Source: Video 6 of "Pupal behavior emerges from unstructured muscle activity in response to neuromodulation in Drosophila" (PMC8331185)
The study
The authors image calcium in the body-wall muscles of intact Drosophila pupae inside a cleared puparium during pupal ecdysis, a behavioural sequence with several phases (P0 to P3), and test what silencing hormone-releasing neurons does to it.

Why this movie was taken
It compares a pupa whose CCAP-secreting neurons are silenced with the potassium channel Kir2.1 (top, labelled NCCAP) with a wild-type pupa during phase P2 (bottom, labelled WT). Muscles express the calcium sensor GCaMP6s under the hlk driver (grey scale, brighter when calcium rises). Both are lateral views by epifluorescence stereomicroscopy, probably background-subtracted. The caption does not explain the white outline or state which end is anterior. Text labels that come up beside each pupa are the authors' names for movements. Sampled at 2 Hz, played at 5 fps; the printed clocks run from 0 to 59 s. Scale bars 250 µm.

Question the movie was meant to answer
How does muscle calcium activity, in place and time, compare between the pupa with silenced CCAP neurons and the wild-type pupa?

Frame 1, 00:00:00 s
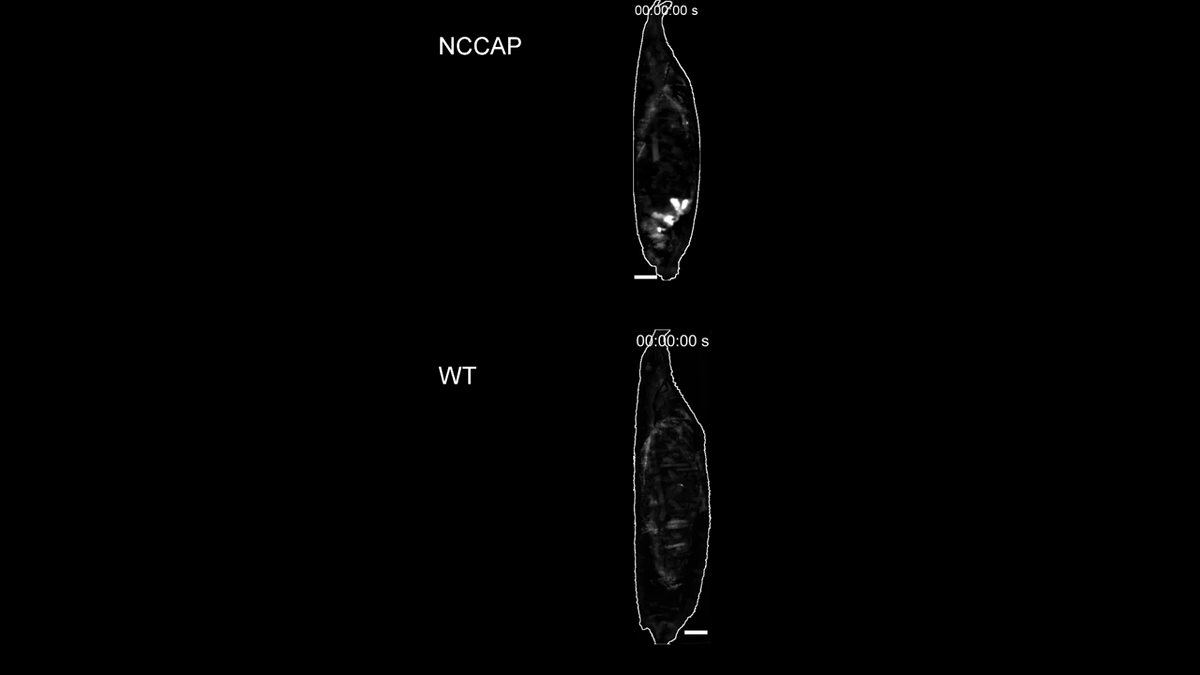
Two Drosophila pupae are being compared as they use their body-wall muscles to work through ecdysis inside the puparium, which the white outline probably traces. Each abdominal segment carries a repeated set of muscle fibres. Motor neurons excite these fibres, calcium rises to trigger contraction, and GCaMP6s brightens with it. In other work, ecdysis-triggering hormone starts the sequence and acts on CCAP neurons, which release CCAP and other peptides, including bursicon, that help reconfigure motor output for the P2 movements, when the head is normally everted (PMC5720592). Kir2.1 holds these neurons hyperpolarized, so the experiment asks what pattern the motor circuits produce without their signal. The pointed end of the case is probably the head end: wild-type rolling contractions, known to run anteriorly (PMC5720592), travel toward it in the same study.

At time zero the silenced pupa's muscles are already strongly active, but only locally: a cluster of short fibres toward the blunt end has high calcium, while most of the body is quiet. Muscle contraction therefore does not require CCAP-neuron output. The wild-type pupa is between strong contractions, or just beginning one, with low calcium and only faint signal along one margin and in side-spanning fibres repeated along the body. These are probably the lateral transverse muscles, which run dorsoventrally. Its muscle signal stops well short of the outline at both ends, perhaps because the body has pulled away from the case. One frame cannot show rhythm or direction of spread.

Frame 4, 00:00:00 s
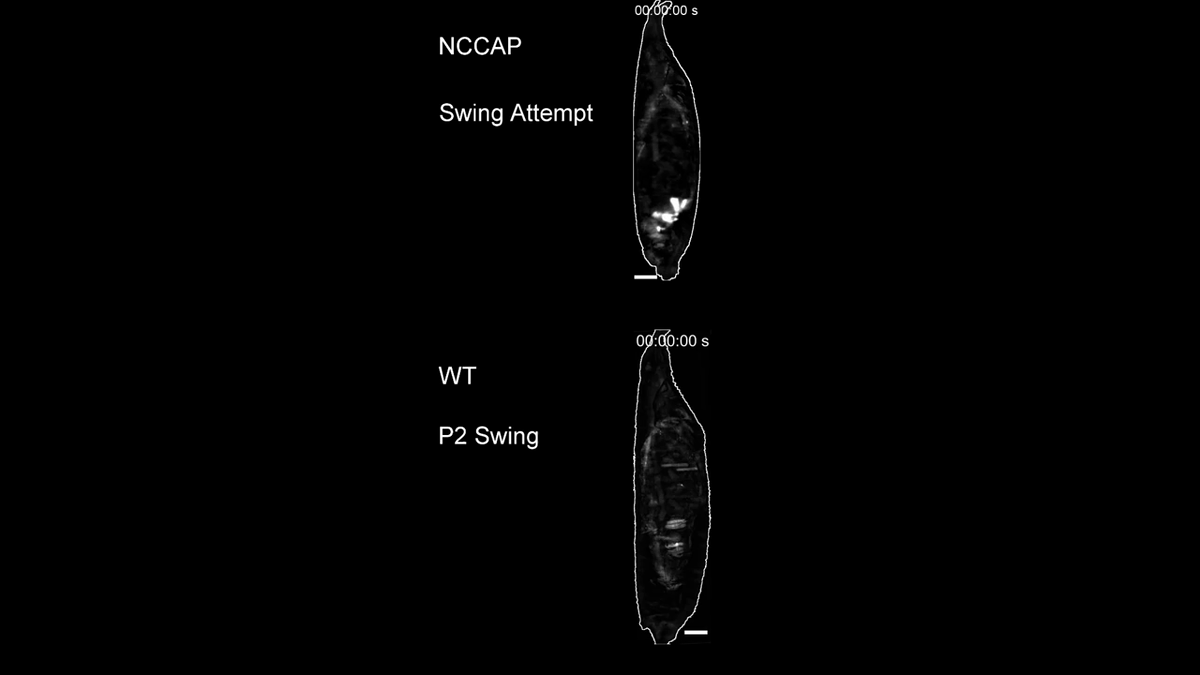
The wild-type pupa is starting a contraction, which supports the second reading in the first note: motor neurons are recruiting side-spanning fibres in several segments. Within the same clock second, a thin pair in a segment toward the pointed end of the puparium has gained calcium from near background, and fibres in segments nearer the other end have brightened, while those between remain dim. The authors call this a P2 Swing. In other work, swinging of the abdomen comes from contractions alternating between left and right sides; this lateral view cannot show whether the opposite side is quiet. Activity is rising at separated levels, so no direction of spread can be read yet.

The silenced pupa's muscles keep high calcium in the same confined cluster, with only small changes among its fibres and no recruitment farther along the body. The authors score this as a Swing Attempt, so they see part of the swing program here; CCAP-neuron output may be needed to extend or coordinate it across segments.

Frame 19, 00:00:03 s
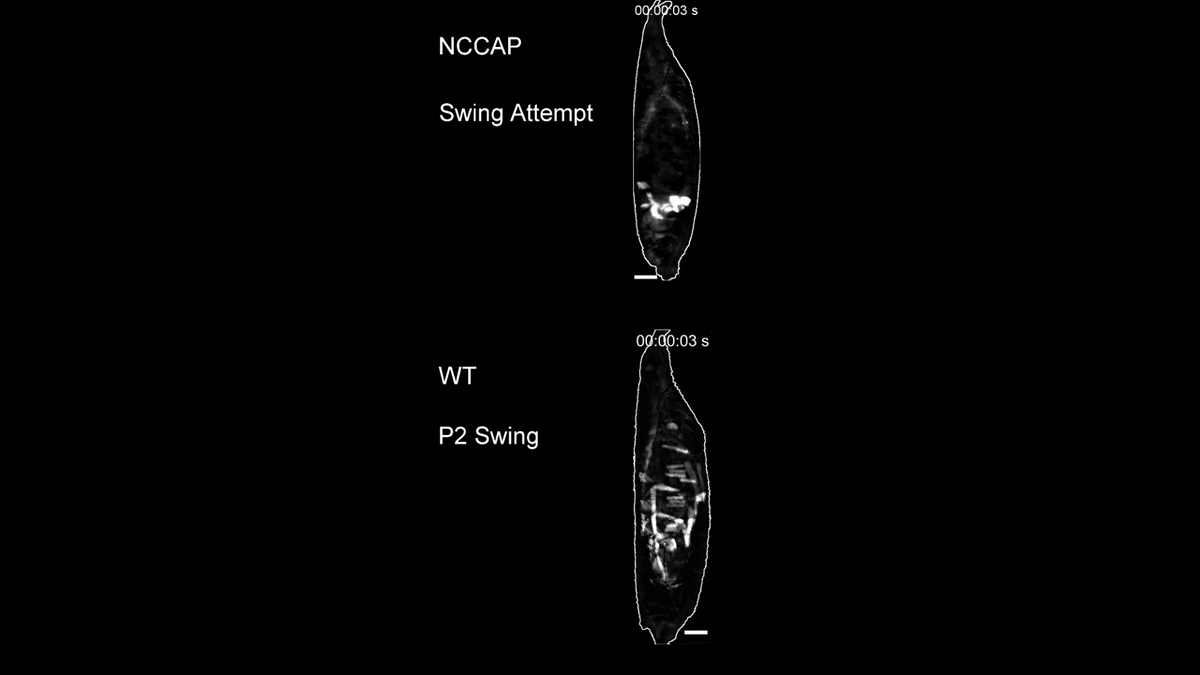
The wild-type pupa sends a wave of muscle recruitment from segments near the blunt end toward the pointed end, probably posterior to anterior, so the direction missing earlier can now be read. Motor circuits recruit successive segments over about three seconds: lengthwise fibres along both margins gain calcium first near the blunt end, then one segment after another. Side-spanning fibres, probably lateral transverse muscles, are already active before lengthwise fibres light up in several segments, so each segment seems to run its own ordered program. A small group nearest the pointed end also brightens by about 3 s, ahead of the wave. The fibre pair toward the pointed end is drawn toward the active segments, showing that the calcium accompanies real shortening. Shortening both margins of one side would bend the abdomen toward it, fitting a swing.

The silenced pupa recruits only a small patch at the opposite margin, slightly nearer the pointed end, while its original cluster stays active and shifts into a crosswise band. Its motor circuits can spread activity locally, but no comparable wave follows; CCAP-neuron signals probably help coordinate such propagation.

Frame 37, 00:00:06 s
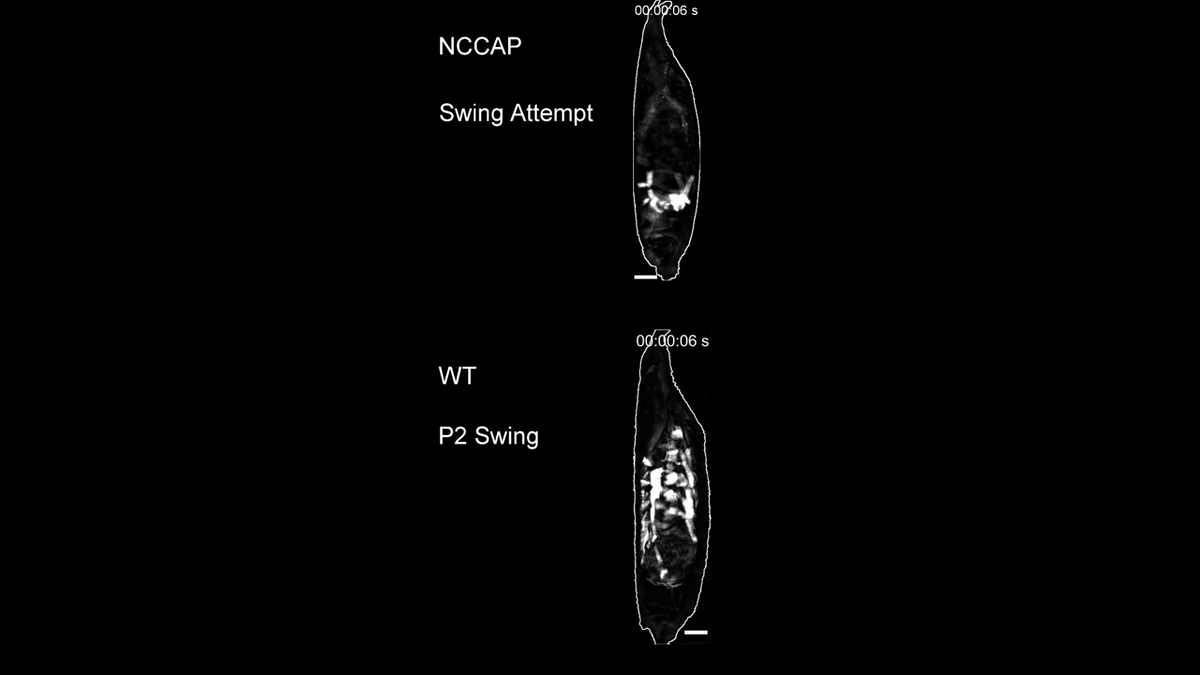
The wild-type pupa carries its wave on to the segments nearest the pointed end while muscles behind it begin to relax. Lengthwise fibres fill in segment by segment until both margins form nearly continuous active columns. The crosswise fibres between them gain calcium and bunch together as the segments draw closer, so this is real shortening. Near the blunt end, several fibres have dimmed, so excitation has a trailing edge as well as a front. Each segment stays active for seconds, longer than the delay to its neighbour, so many contract together, probably adding up to one large bend.

The silenced pupa now recruits lengthwise fibres at both margins beside its cluster, toward the pointed end, with a faint crosswise band between them. This tempers the last note: its circuits can start a wave-like advance in the same direction, with a similar two-margin pattern, but here it covers only about one segment. Silencing CCAP neurons thus seems to limit propagation more than the local motor pattern.

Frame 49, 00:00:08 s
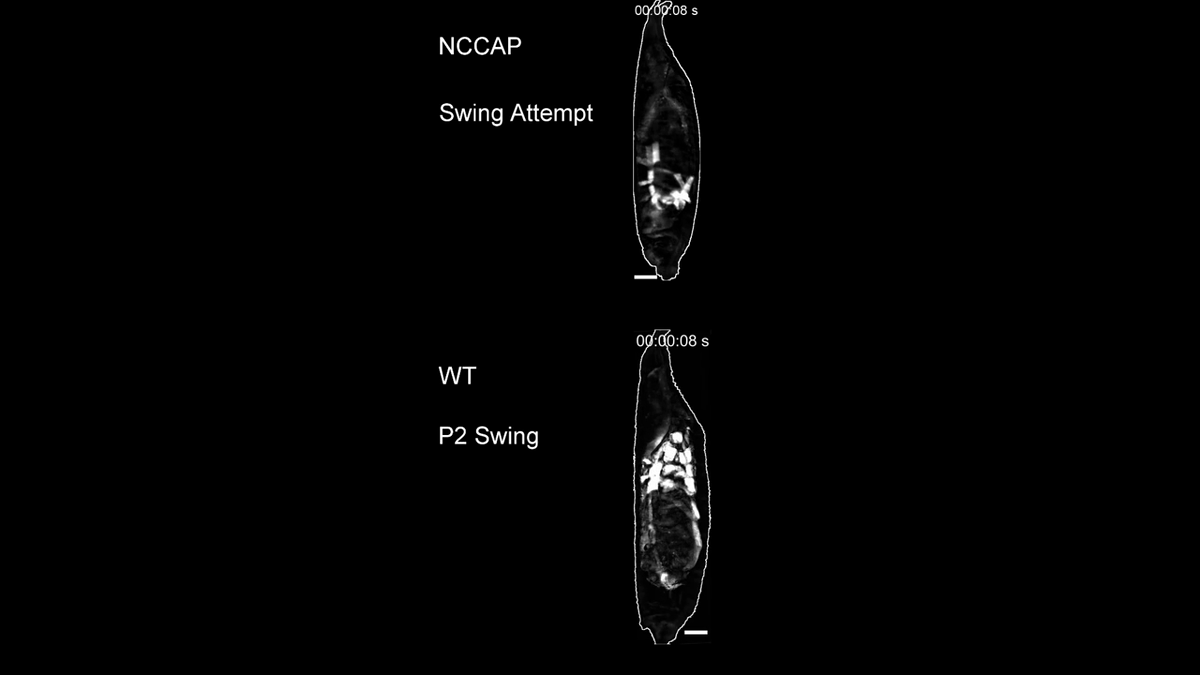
The wild-type pupa is finishing its wave: motor drive is now concentrated in the segments nearest the pointed end, while those behind are released. Crosswise and lengthwise fibres fill in there as a compact block. The block shortens from both sides: its trailing edge moves toward the pointed end, while the group nearest that end is drawn back slightly toward the blunt end. The relaxing segments behind it look stretched and rounded, probably from the pull of the block and from displaced body fluid. Relaxation is uneven: lengthwise fibres along one margin dim well ahead of their counterparts opposite, so the two columns are probably controlled separately. GCaMP6s decays slowly, so excitation may have ended earlier than the dimming suggests. A small spot at the blunt end stays active, outside the wave.

The silenced pupa recruits lengthwise fibres at one margin in the next segment toward the pointed end, brightening over about a second. Its advance therefore goes farther than I described, but it is slow and one-sided here. Its original cluster remains active, so no clear trailing edge follows; CCAP-neuron signals may help turn segments off as well as on.

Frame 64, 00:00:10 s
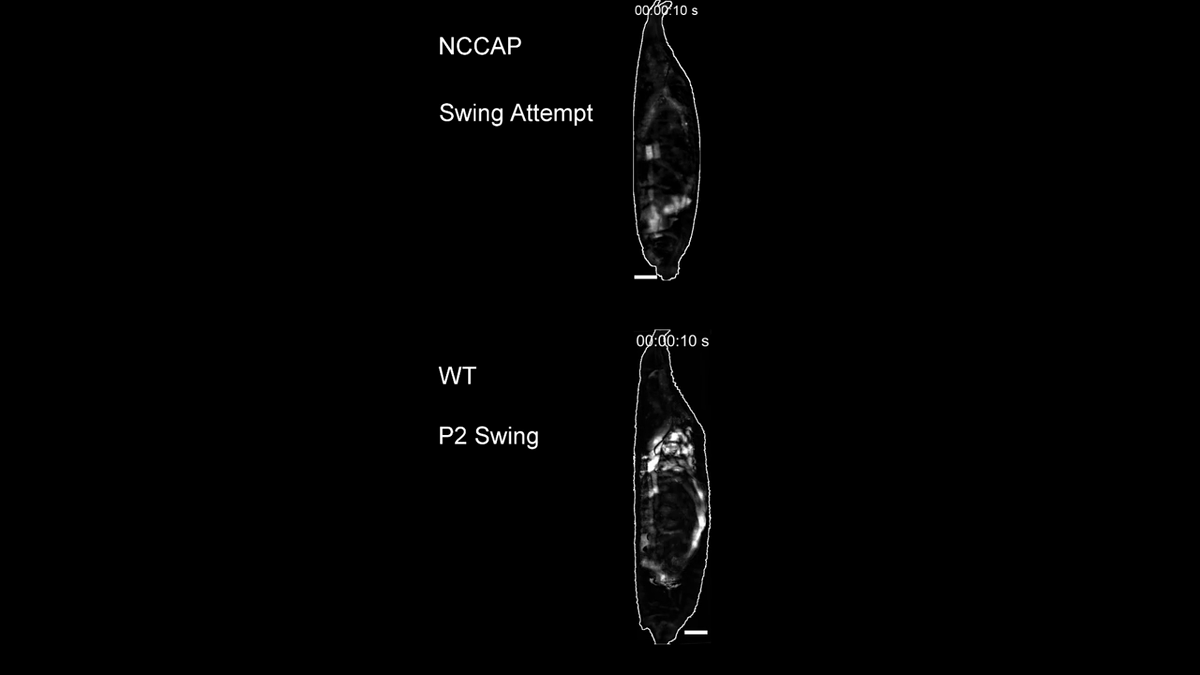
The wild-type pupa is ending its swing as drive leaves the last active block. The block's crosswise fibres lose calcium first in the segment farthest from the pointed end, which stretches open again, so relaxation follows recruitment in the same direction. Meanwhile, lengthwise fibres along one margin of the relaxed segments gain calcium again, brightest at about 9 s, as that margin bows outward. I called this margin slow to relax, but it is at least partly reactivated. Its fibres may belong to the opposite side, starting the next swing, though bending could also bring more of them into view.

The silenced pupa's attempt collapses: its original cluster dims and slackens toward the blunt end, while the margin pair recruited later fades more slowly. It can therefore switch segments off in order, which weakens my suggestion that CCAP-neuron signals are needed for this. No further segment is recruited. A blurred patch brightens near the blunt end, possibly muscle on the far side.

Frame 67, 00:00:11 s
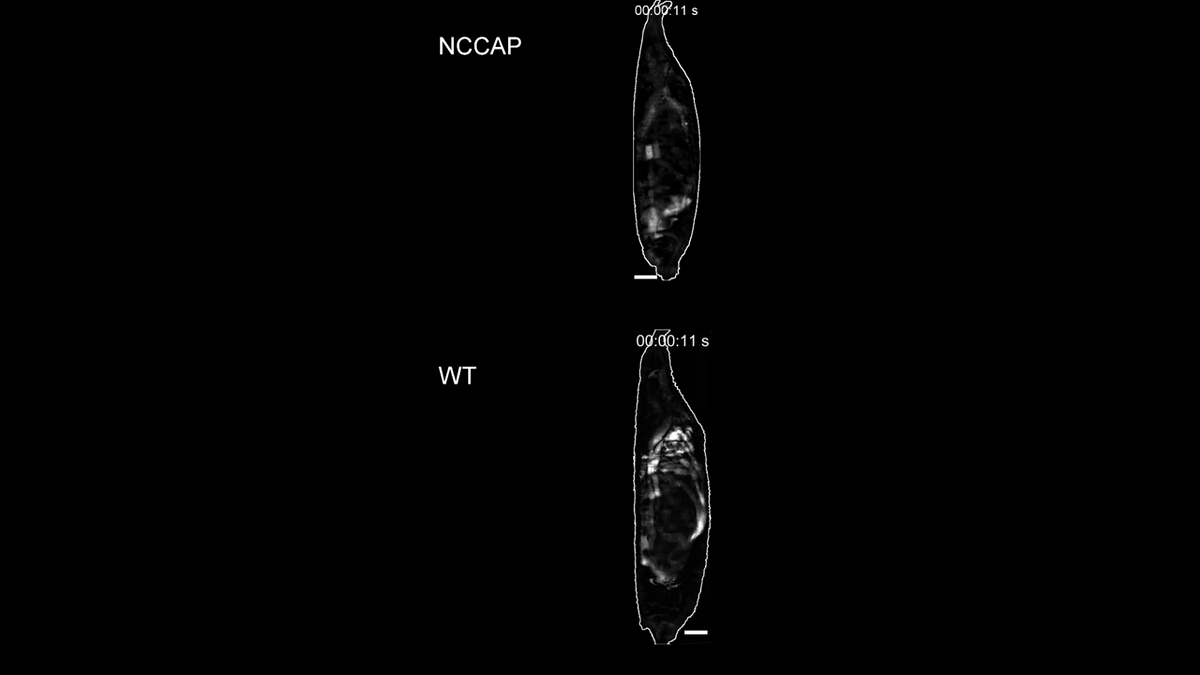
The wild-type pupa is relaxing out of its swing, and the authors' movement labels end for both animals. In its last active block, the crosswise fibres separate into distinct bars as the segments draw apart again, while those nearest the pointed end stay brightest, so release still follows recruitment. The bowed margin is losing calcium from its pointed-end side, leaving its strongest signal in a shorter stretch toward the blunt end. I suggested this might start the next swing; with no spread toward the pointed end, that is not supported so far. At the opposite margin near the blunt end, a small group of fibres keeps or slightly gains calcium, too little to call a new wave.

The silenced pupa changes little: its original cluster and the blurred patch beside it fade slightly, and no new segment is recruited. Its attempt thus ends after only a short advance, whereas the wild-type wave reached the last segments toward the pointed end.

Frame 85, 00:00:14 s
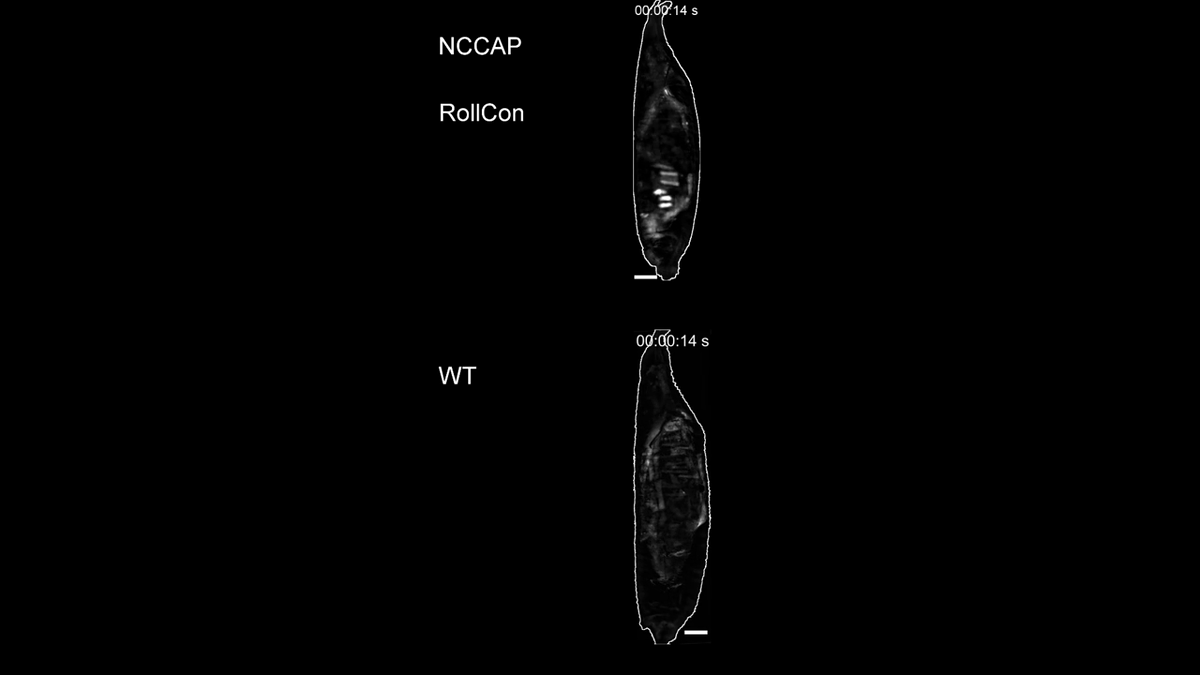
The silenced pupa starts a new movement while the wild-type pupa's visible side rests between contractions. As its last margin pair fades, the silenced pupa recruits side-spanning fibres, probably lateral transverse muscles, just beyond its old cluster. One segment's set gains calcium at about 12 s and shortens from long bars into thick stubs, showing contraction. The next segment toward the pointed end follows roughly a second later, its fibres still long, with faint lengthwise signal along the adjacent margin. The authors call this RollCon, probably a rolling contraction; in other work, rolling contractions characterize the phase before P2 and run toward the head on alternating sides (PMC5720592). Segment-to-segment propagation therefore does not require CCAP-neuron output, and these circuits are perhaps still running that earlier program.

The wild-type pupa loses calcium almost everywhere as its segments spread apart. Short crosswise fibres near the blunt end brighten briefly at about 12 s, but recruit no neighbours. The bowed margin fades in place, so it started no swing on the side we see; a swing of the far side would be hidden.

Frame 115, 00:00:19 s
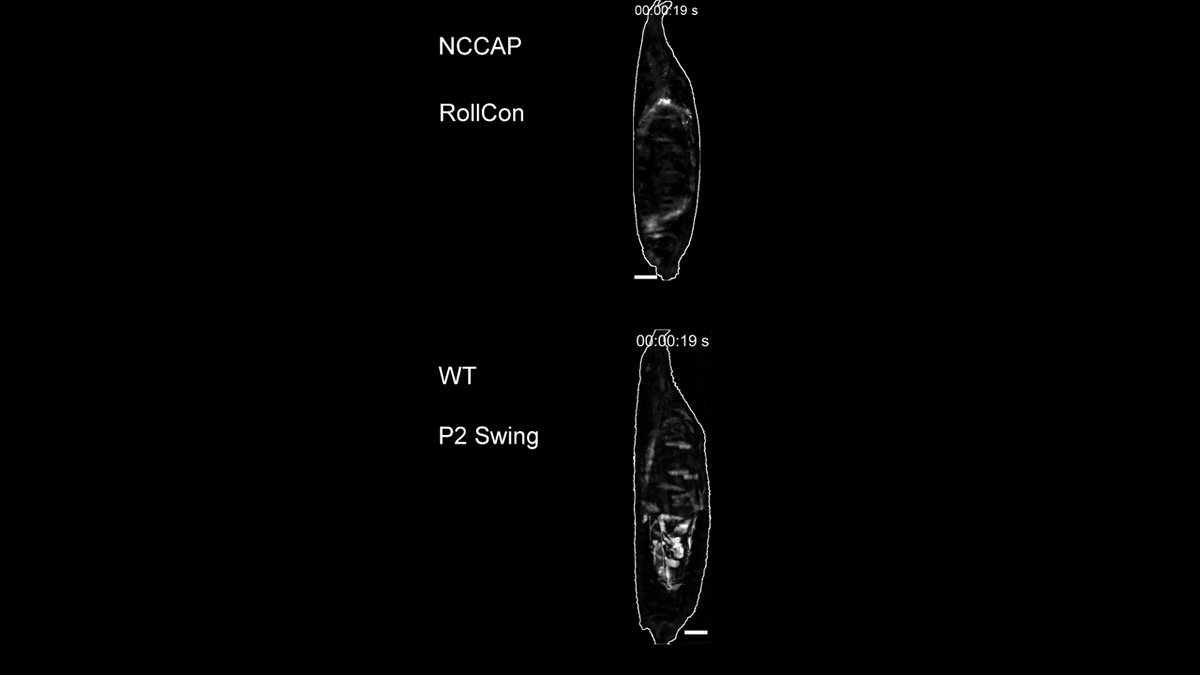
The silenced pupa completes a full wave: its motor circuits recruit side-spanning fibres segment by segment toward the pointed end, reaching the last segments at about 16–17 s and dimming behind the front. Lengthwise fibres along one margin follow, while the opposite margin joins only briefly near the pointed end. By 19 s nearly all muscles are quiet except a small group at that end. I said silencing mainly limits propagation; that now seems true of swing attempts, not of all waves. Missing CCAP-neuron signals probably affect which pattern is assembled and how strongly each segment joins it.

The wild-type pupa rests until about 17 s, then starts a second swing, roughly 17 s after the first. Side-spanning fibres gain calcium in two segments near the blunt end, and within about a second at nearly every level. The blunt-end segments then recruit lengthwise fibres too and pull into a compact block, so widespread activation precedes the stronger wave. The silenced pupa's wave builds no such block.

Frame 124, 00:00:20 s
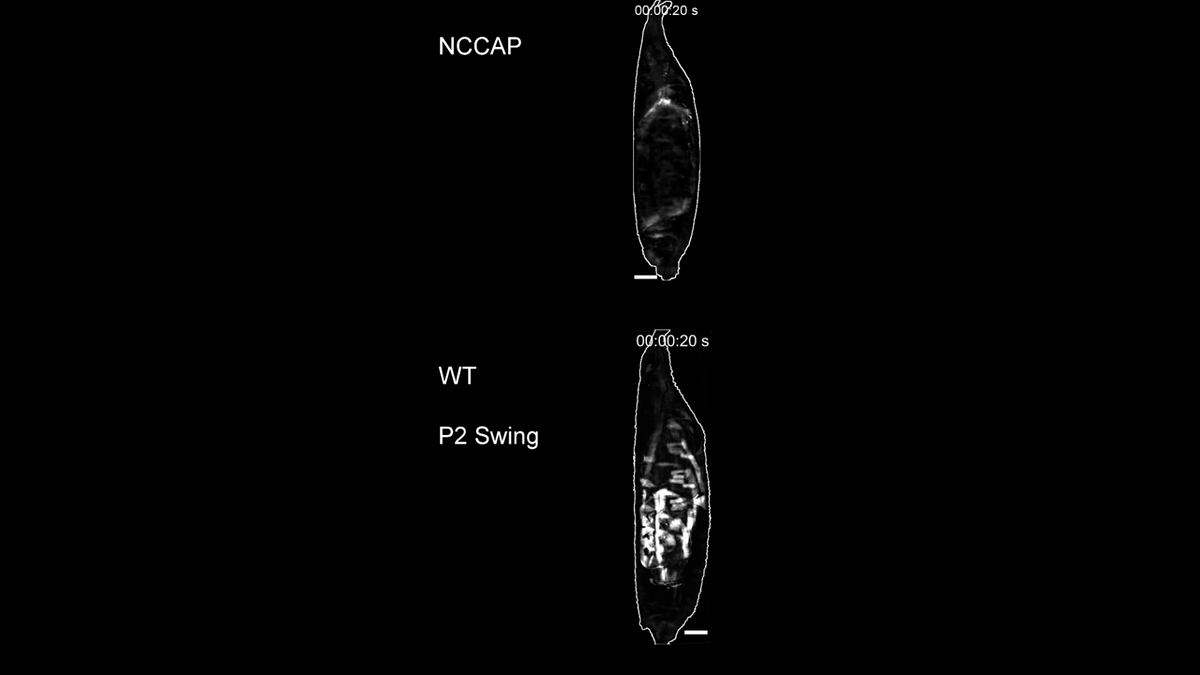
The wild-type pupa has moved from building its contracted block to propagating the swing. Motor drive recruits lengthwise fibres in the next segment toward the pointed end, where a broad central band gains calcium within about a second, and along one margin for several segments beyond. Side-spanning fibres there were already active, so the local order of the first swing repeats. Segments ahead are drawn toward the block, confirming shortening. Crosswise fibres nearest the blunt end fade, probably the start of a trailing edge. Late in the interval, a dense set along the opposite flank brightens sharply and that flank bulges toward the case. Those fibres are probably newly recruited, though body rotation could also expose them.

The silenced pupa recruits nothing new as its rolling contraction ends. The small group toward the pointed end stays active while the blurred band near the blunt end fades, so its completed wave does not immediately trigger another.

